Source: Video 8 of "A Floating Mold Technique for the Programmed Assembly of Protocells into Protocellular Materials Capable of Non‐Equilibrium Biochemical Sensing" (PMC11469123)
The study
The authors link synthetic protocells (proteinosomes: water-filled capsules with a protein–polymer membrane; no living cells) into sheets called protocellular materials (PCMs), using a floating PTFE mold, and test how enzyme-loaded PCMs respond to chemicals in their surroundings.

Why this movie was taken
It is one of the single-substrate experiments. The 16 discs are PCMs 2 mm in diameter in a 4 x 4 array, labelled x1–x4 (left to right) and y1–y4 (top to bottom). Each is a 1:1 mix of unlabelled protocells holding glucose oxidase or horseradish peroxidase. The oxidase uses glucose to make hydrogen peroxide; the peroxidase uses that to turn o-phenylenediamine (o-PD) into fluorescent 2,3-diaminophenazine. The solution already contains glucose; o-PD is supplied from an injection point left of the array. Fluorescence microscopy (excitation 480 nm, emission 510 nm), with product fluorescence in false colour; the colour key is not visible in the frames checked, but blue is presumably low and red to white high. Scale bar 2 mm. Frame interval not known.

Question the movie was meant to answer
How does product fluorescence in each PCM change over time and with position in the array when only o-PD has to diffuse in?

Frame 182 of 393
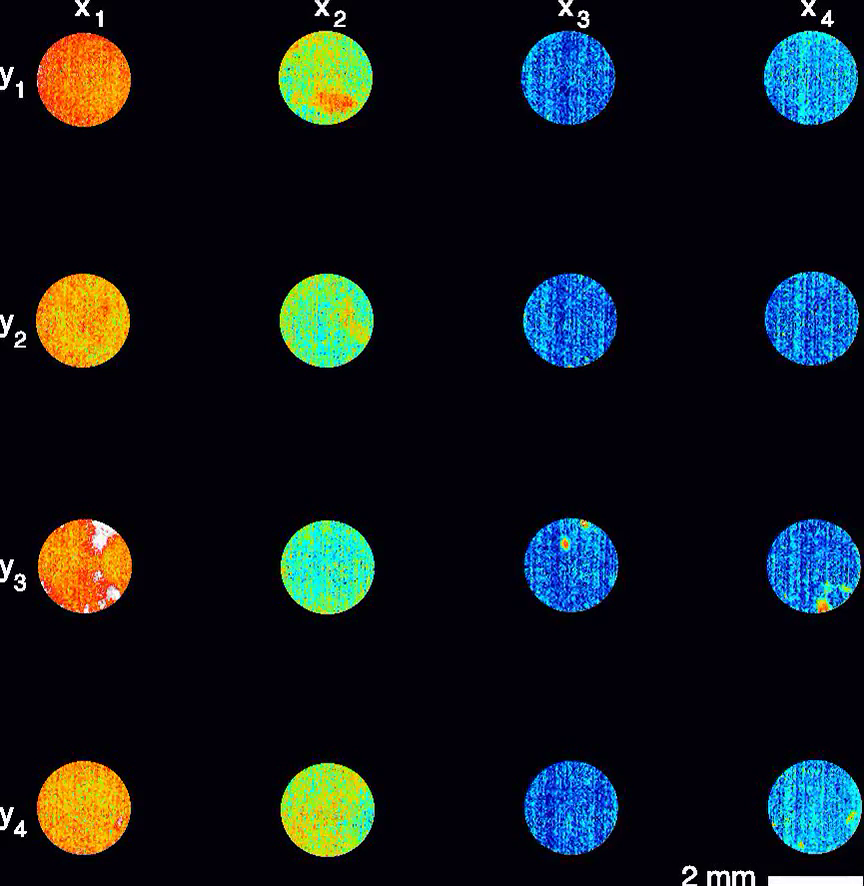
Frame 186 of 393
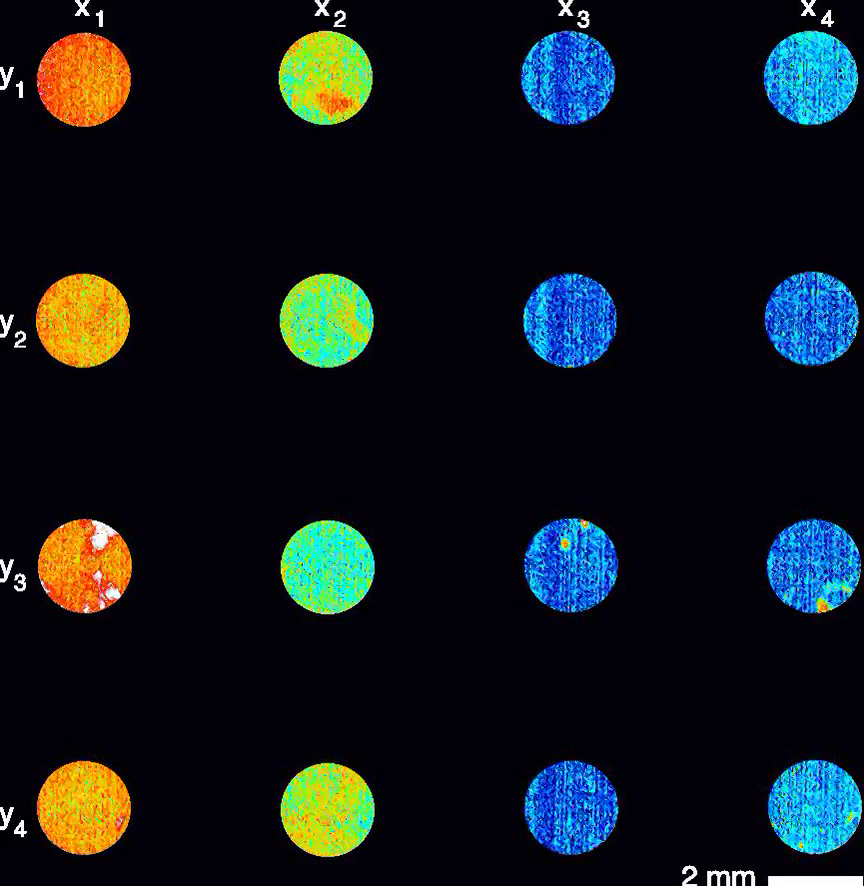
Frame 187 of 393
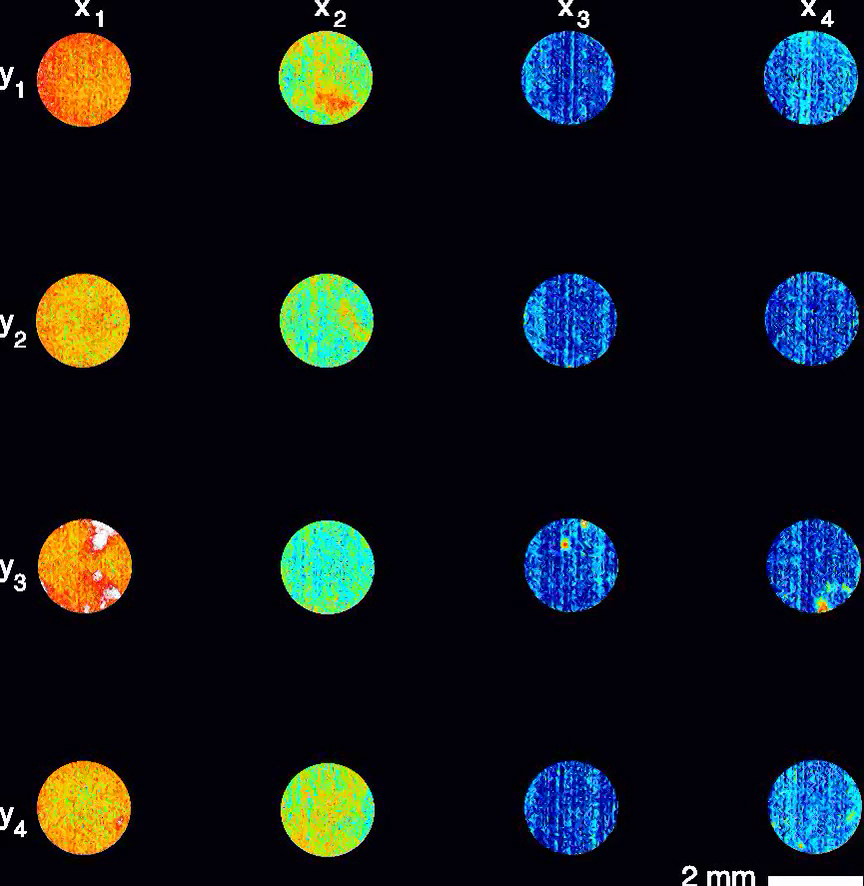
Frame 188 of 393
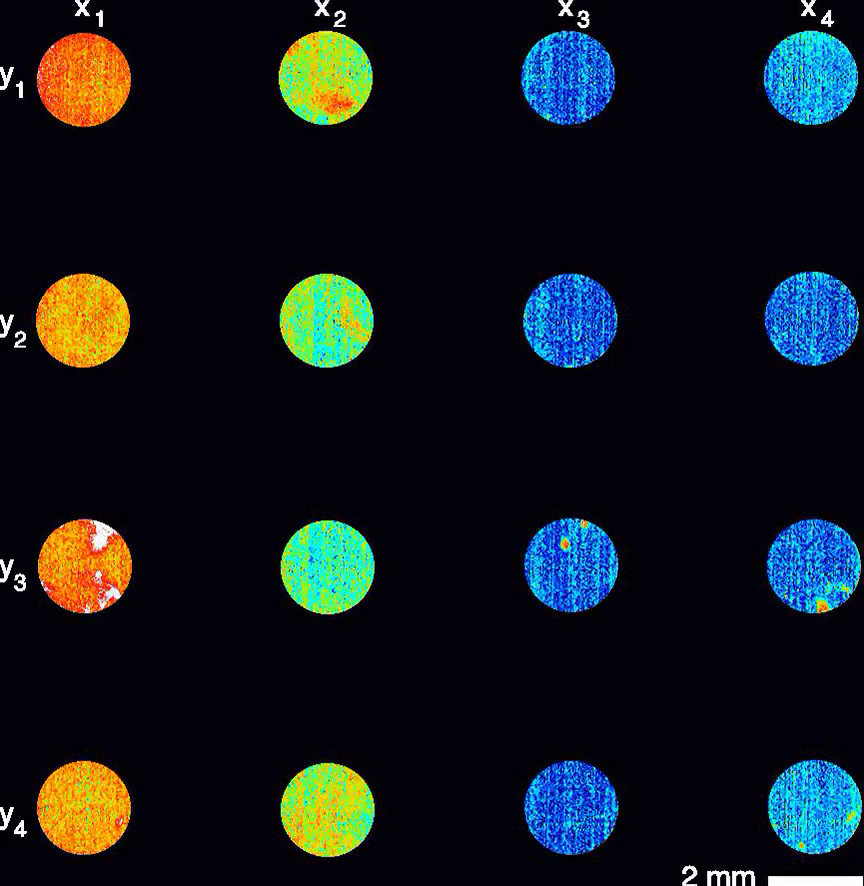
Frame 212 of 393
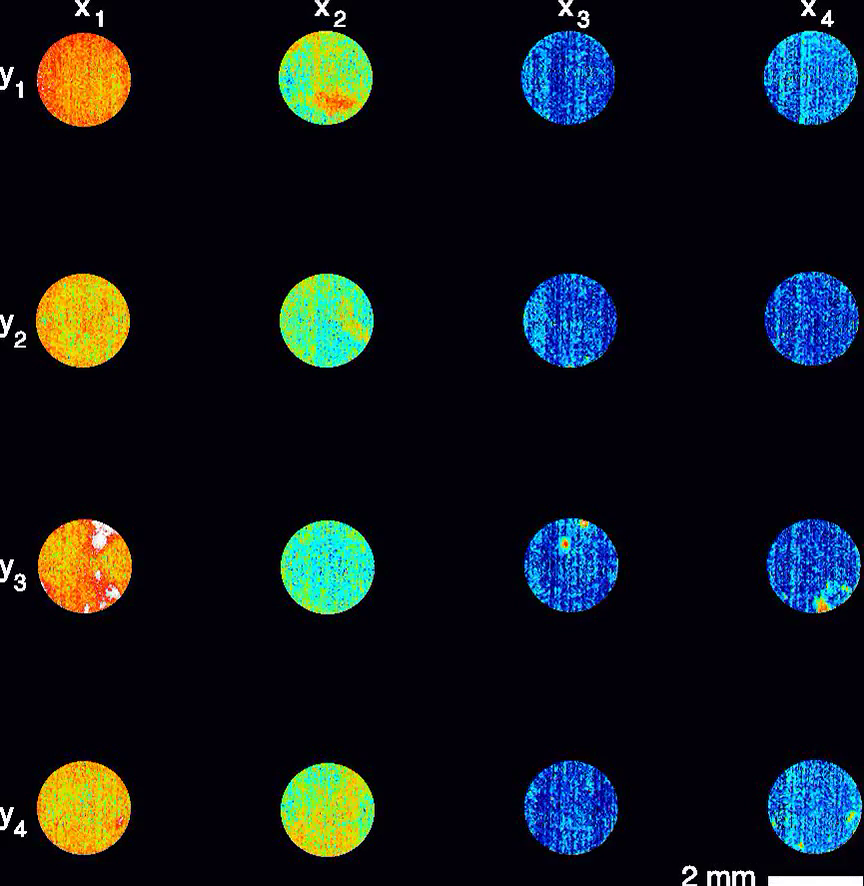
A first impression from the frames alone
Internal gradient reverses within a disc: the first-reached side fades while the late-reached side overtakes it. Frames: product in x2y4 enters from the side facing the source and the middle rows and is strongest there at frames 113-135. The disc evens out by about 180-202. By 247-393 the opposite outer side is strongest and the first-reached corner is low. x2y1 also ends with a low near side and a stronger far side. Substrate entry alone would leave the near side ahead. Inference: each protocell region may have a limited productive lifetime or a local loss that begins when o-PD arrives, such as peroxidase inactivation, over-oxidation, or product washout on the exposed side. The late side may also benefit from peroxide stored before o-PD came. Uneven enzyme loading or thickness could give the same final pattern.

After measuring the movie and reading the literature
First-lit edge of some discs fades first
In two of six measurable discs of enzyme-loaded artificial tissue, the edge that lit up first also faded first and ended clearly dimmer than the late edge, but a control with no travelling chemical shows similar reversals, so the cause is open.

The discs are sheets of artificial cells that turn o-PD into a fluorescent product, using peroxide made from glucose. The first reader saw disc x2y4 light first on the side facing the source yet end brightest on the opposite side. That is real. On a 0-100 rank scale recovered from the false colour, far minus near ran from +1 at the start to -19 at frames 113-135, zero near frame 190 and +26 at the end; the near side fell while the far side rose. x2y1 does the same. These are 2 of the 6 discs with a clear arrival gradient; x1y4 shows a small reversal, and x1y1, x2y2 and x2y3 none.

The main result against a special cause comes from the control. In S7, where both substrates are everywhere from the start and no front travels, 8 of 11 measurable discs also reverse by 5 units or more, under a looser threshold. In the three front movies together it is 10 of 21. So the reversal is common but neither universal nor dependent on a front. Its size also follows the far/near amplitude ratio, strongly in this movie and S6 (r about 0.9), as uneven thickness, loading or exchange with the bath would predict.

Front timing is still plausible in the two best discs. Cut into five strips, x2y4 lights in order from frame 105 to 163 and starts to fade in the same order but much more slowly: 190, 256, 361, and not at all in the last two. x2y1 behaves alike, with equal amplitude in all strips once its old bright patch is left out. Several S9 discs and one in S6 reverse without a brighter late side. Fading spread clearly more slowly than lighting in 10 of 21 front-movie discs.

The reader's plain idea, a fixed lifetime from o-PD arrival, fails: time from half-rise to fading grows about threefold or more across one disc. A general local loss fits, and the paper already gives it for whole discs: substrate is used up and product leaks into the bath. Which side goes first because of arrival, and which because of material, was not separable; rotated discs, thickness maps and enzyme assays are missing. Fig. S3 shows only small thickness fields.

The paper plots whole-disc rise, fall and x2y4 overtaking x1y4 but not the reversal inside a disc. My literature search was small and found no match. This is an ordinary depletion-and-loss pattern at finer scale, worth noting mainly because disc averages hide it.

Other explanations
1. Uneven thickness, enzyme loading or exchange with the bath (thin side fills and empties fast): about 30% as main cause, and likely a contributor. For: 8 of 11 discs in the no-front control; amplitude-ratio correlation; x2y4 amplitude rises 37.7 -> 45.6 and its rise slows along the same axis. Against: flat amplitude in x2y1 without patch; near-equal start brightness in x2y4; three S9 reversers and S6 x3y4 have far/near amplitude ratios near or below 1 (0.79-1.02 and 0.96); x2y1 and x2y4 reverse in all three front movies. Fig. S3 shows small confocal fields with visible local unevenness, no whole-disc thickness map.

2. Fixed productive lifetime after o-PD arrives: about 5%. Half-rise to 90% fall goes from 85 to 230 frames and beyond the record across x2y4, and 68 to over 250 in x2y1; one common pulse shape fails (near 0.63, far 0.99 at 225 frames after half-rise).

3. Peroxidase inactivation by peroxide: about 15% as main cause, overlapping the best reading. Established for HRP in solution (PMC10435507). Later-reached parts of x2y4 did not peak lower (Spearman +0.85), against damage before arrival; damage during turnover is untested.

4. Peroxide stored before arrival: about 5%; not testable here. S9, with glucose arriving last, also reverses.

5. Bleaching, drift, display scaling: under 3%.

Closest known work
Nearest: PMC11469123 (source, opened): same experiment, whole-disc pulse, crossover and depletion/washout explanation. What is left as new is only the within-disc description and the count, including that the no-front control shows it too. PMC9448809 (opened at search passages): GOx/HRP/catalase protocell layers with peroxide measured by position; no reversal in the passages read. PMC6658542 (opened at passages): gradients change coacervate droplets and so position-dependent HRP output; not a passing pulse. PMC10435507 (opened at passages): HRP inactivation in solution. PMC8740067 (review): seen in search, not opened.

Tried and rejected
Front-specific cause: control S7 came out against it (8 of 11 discs). Universal rule: rejected (10 of 21 front-movie discs at 5 units, 5 of 21 at 10). Slower switch-off front as a general property: only 10 of 21; both features together in 7 of 21. Common pulse with a time shift: rejected for x2y4. Fixed lifetime: rejected. Old bright patch as the whole cause: rejected for x2y4, and for x2y1 after leaving it out. 'Outer side wins': not general (S6 x3y4). Drift, duplicates, lookup error: rejected. No transport model was fitted. Checks gave no usable output; a check stopped after its first plot.

